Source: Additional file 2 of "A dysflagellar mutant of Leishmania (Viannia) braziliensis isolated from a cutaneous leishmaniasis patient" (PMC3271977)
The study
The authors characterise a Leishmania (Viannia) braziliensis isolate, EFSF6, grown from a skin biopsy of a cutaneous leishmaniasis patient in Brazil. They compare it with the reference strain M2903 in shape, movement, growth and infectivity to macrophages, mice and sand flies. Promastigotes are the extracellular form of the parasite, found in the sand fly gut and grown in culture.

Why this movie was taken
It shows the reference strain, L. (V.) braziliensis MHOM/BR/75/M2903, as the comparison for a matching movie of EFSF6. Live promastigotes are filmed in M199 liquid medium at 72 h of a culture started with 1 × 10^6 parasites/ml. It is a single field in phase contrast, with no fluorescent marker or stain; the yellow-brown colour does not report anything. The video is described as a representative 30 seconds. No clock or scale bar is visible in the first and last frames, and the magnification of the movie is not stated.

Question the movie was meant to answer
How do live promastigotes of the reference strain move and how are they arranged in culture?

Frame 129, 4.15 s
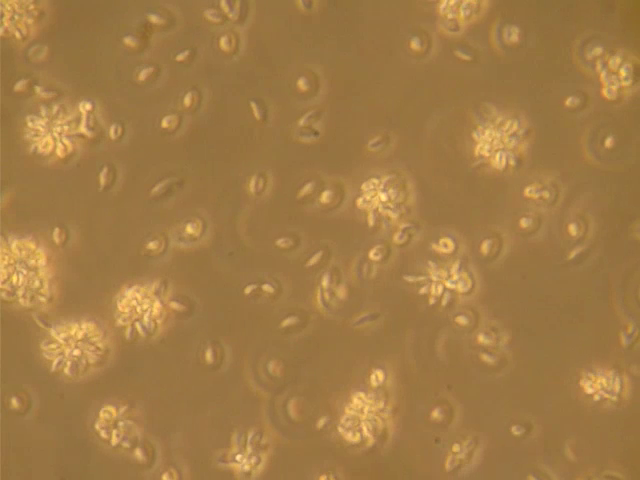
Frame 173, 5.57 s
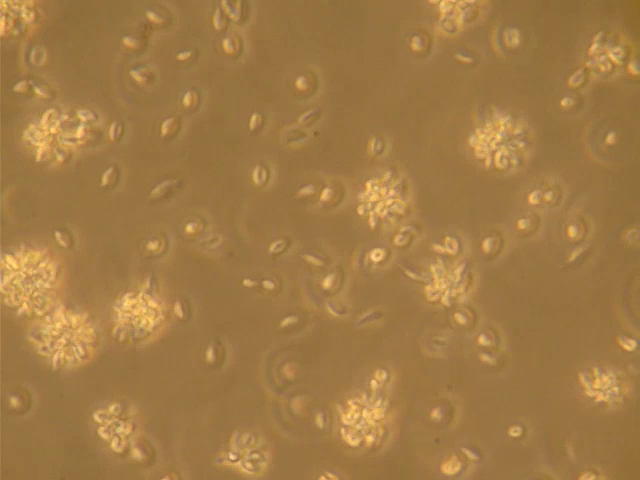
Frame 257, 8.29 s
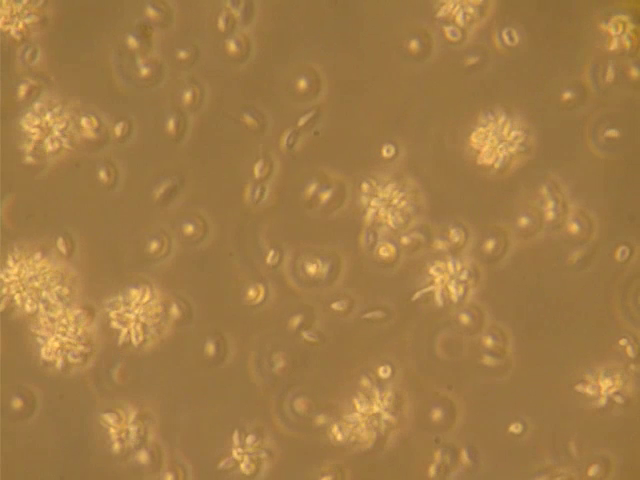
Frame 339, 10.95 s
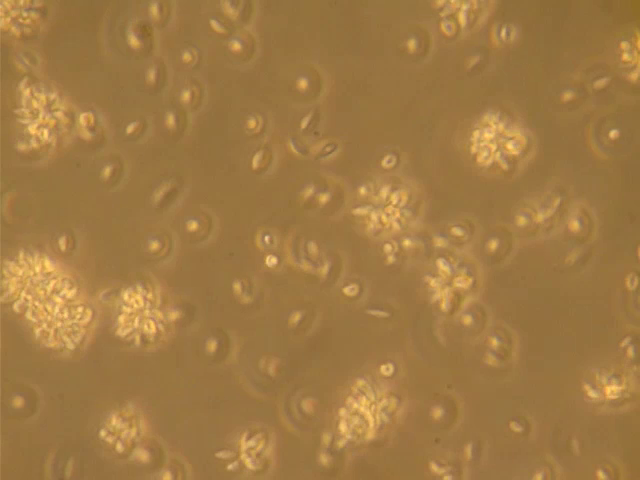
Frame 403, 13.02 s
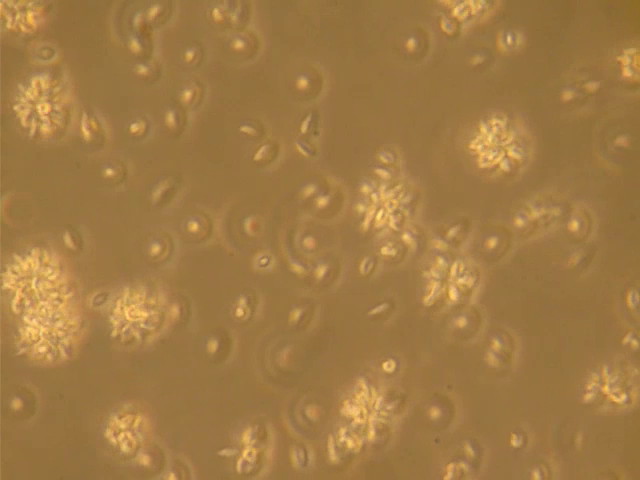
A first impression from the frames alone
Rosettes touch, broaden their contact, separate and touch again without merging. Seen: the two rosettes meet at about 5.6 s and share a broad boundary at about 11 s. They narrow to a waist, show a clear gap near 17.7 s, touch again around 23 s, part, and press together at 29.6-30 s. Each regains its own radial petals when apart. While in contact, the lower one also moves from diagonally below its partner to directly below it. Inference: each rosette keeps its own attachment centre, and the contact is weak edge adhesion or interlocked petals. A snapshot taken at 11 s would count them as one large cluster, which matters when cluster size is compared between strains.

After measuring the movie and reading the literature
Parasite rosettes collide, press together and partly separate
In a 30-second film of living Leishmania, one pair of flower-shaped cell clusters moves together, presses into close contact, loosens until a gap opens along the visible part of the boundary, and presses together again.

What is missing comes first. Complete separation was not shown in either of the two rosette contacts in this movie. One reopened along the visible part of its boundary; the other stayed joined. Tests for separate flagellar centres, contact strength and cell exchange need labels and 3D imaging and cannot be run on this film.

Leishmania promastigotes often form rosettes, with flagella inward and bodies outward (established knowledge). Here two rosettes at the left margin begin with bare medium between them, close from 124 to roughly 50 pixels between centres, share a broad boundary, turn from diagonal to nearly vertical, loosen to 91 pixels at 26 s and press together again at the end (crops). Stage drift and repeated frames do not explain this. Several other rosettes also move, in differing directions, so a uniform current is unlikely, but local flow was not tested.

The first reader's timing needs correcting. At 17.7 s petals still cross a narrow neck, and contact continues to about 23.5 s. The opening is at 24-28 s and on the right only. Near the image edge the seam stays brighter than before contact, with a thin cell or strand in it, and a second gap measure never recovered. The frame cuts the upper rosette throughout. The pair may have remained tethered.

The interpretation, two separate centres with weak adhesion, cannot be decided. Radial petals in both bodies fit two centres but do not show them. The joined outline is about 11% smaller in close contact, which compression, interlocking or overlap in depth would each give. My velocity-coupling test was uninformative, because rosettes that never touched gave correlations as large. A slender cell swings into the gap just before contact, a single event that began after the approach.

In the flagellum-defective isolate EFSF6 no comparable approach was seen among about 15 clusters. Its outlines change less, but that measure includes flicker, and automatic merge/split counts did not separate the strains. This is one field per strain, and the paper already reports the loss of displacement.

The paper shows and describes rosettes and motility (Figure 1B and text), not contacts. Self-propelled rosettes are known in Caulobacter. What remains is one pair's contact sequence and a modest caution: a still at 11 s could count these two rosettes as one. I regard it as a small, ordinary consequence of mobile clusters meeting.

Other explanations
1. After first contact the pair stays tethered by a cell or petals at the left edge, and the 'separation' is stretching. For: bridging petals, strand and residual seam signal above the pre-contact value, axis gap never restored. Against: phase halos raise a narrow seam. About 50%; compatible with the main explanation.
2. The rosettes lie partly at different depths and overlap in projection. For: about 11% area deficit and a centre spacing below the touching distance. Against: similar focus by eye and no marked brightening (mean 33-37 at 6-15 s; 31.6-38.2 overall). Partial overlap about 35%; sole cause about 10%. A single focal plane cannot settle it.
3. Two lobes of one cluster from the start. Against: bare background in the visible seam at 2 s (about 0). Under 3% for the visible part.
4. Stage drift: excluded. Local fluid flow: about 10%, not separately tested.
5. Active pulling by the bridging cell. For: timing. Against: closing had begun at 0 s, one event. About 10%.

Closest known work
Nearest opened for the organism: PMC3271977 (source), same movie, which reports rosettes and motility. What is left as new is only the contact sequence of one pair.
Nearest opened for the mechanism: PMC7568532 (passages), Caulobacter rosettes that propel themselves and roll near a surface. Same: a mobile rosette-shaped aggregate. Different: a bacterium with holdfasts; I saw nothing on contact between rosettes in the passages read.
Opened by word search without a relevant match: PMC8794473 (cluster hits are transcriptomic), PMC9144296, PMC4154677, PMC6615630.
Abstract only: PMC11520290, Crithidia adhering to artificial substrates by its flagellum.
Ten searches found no paper on contact between Leishmania rosettes. They cover titles and abstracts of openly licensed papers only, so this is weak evidence of absence.

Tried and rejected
Stage drift and repeated frames: excluded. Velocity correlation: uninformative, non-touching rosettes gave equally large values. Automatic merge/split counts: M2903 5/3, EFSF6 3/4, not used; they include flicker and do not favour the strain difference. Cluster-mask change over about 10 s: 0.50 in M2903, 0.13 in EFSF6, but about 0.26 and 0.06 already at 2 s, so it mixes outline flicker with movement. Axis gap: did not return to zero after contact, which led to the column-resolved seam; that reads about 0 at 2 s, so it does detect a real gap. Joined area at 4-12 s: rejected, mask often includes the third rosette. Central pair: spacing 84-104 px, no contact cycle. Top-left pair: 125 px falling to about 40-50 px, joined from about 19-20 s and not reopened by 30 s.

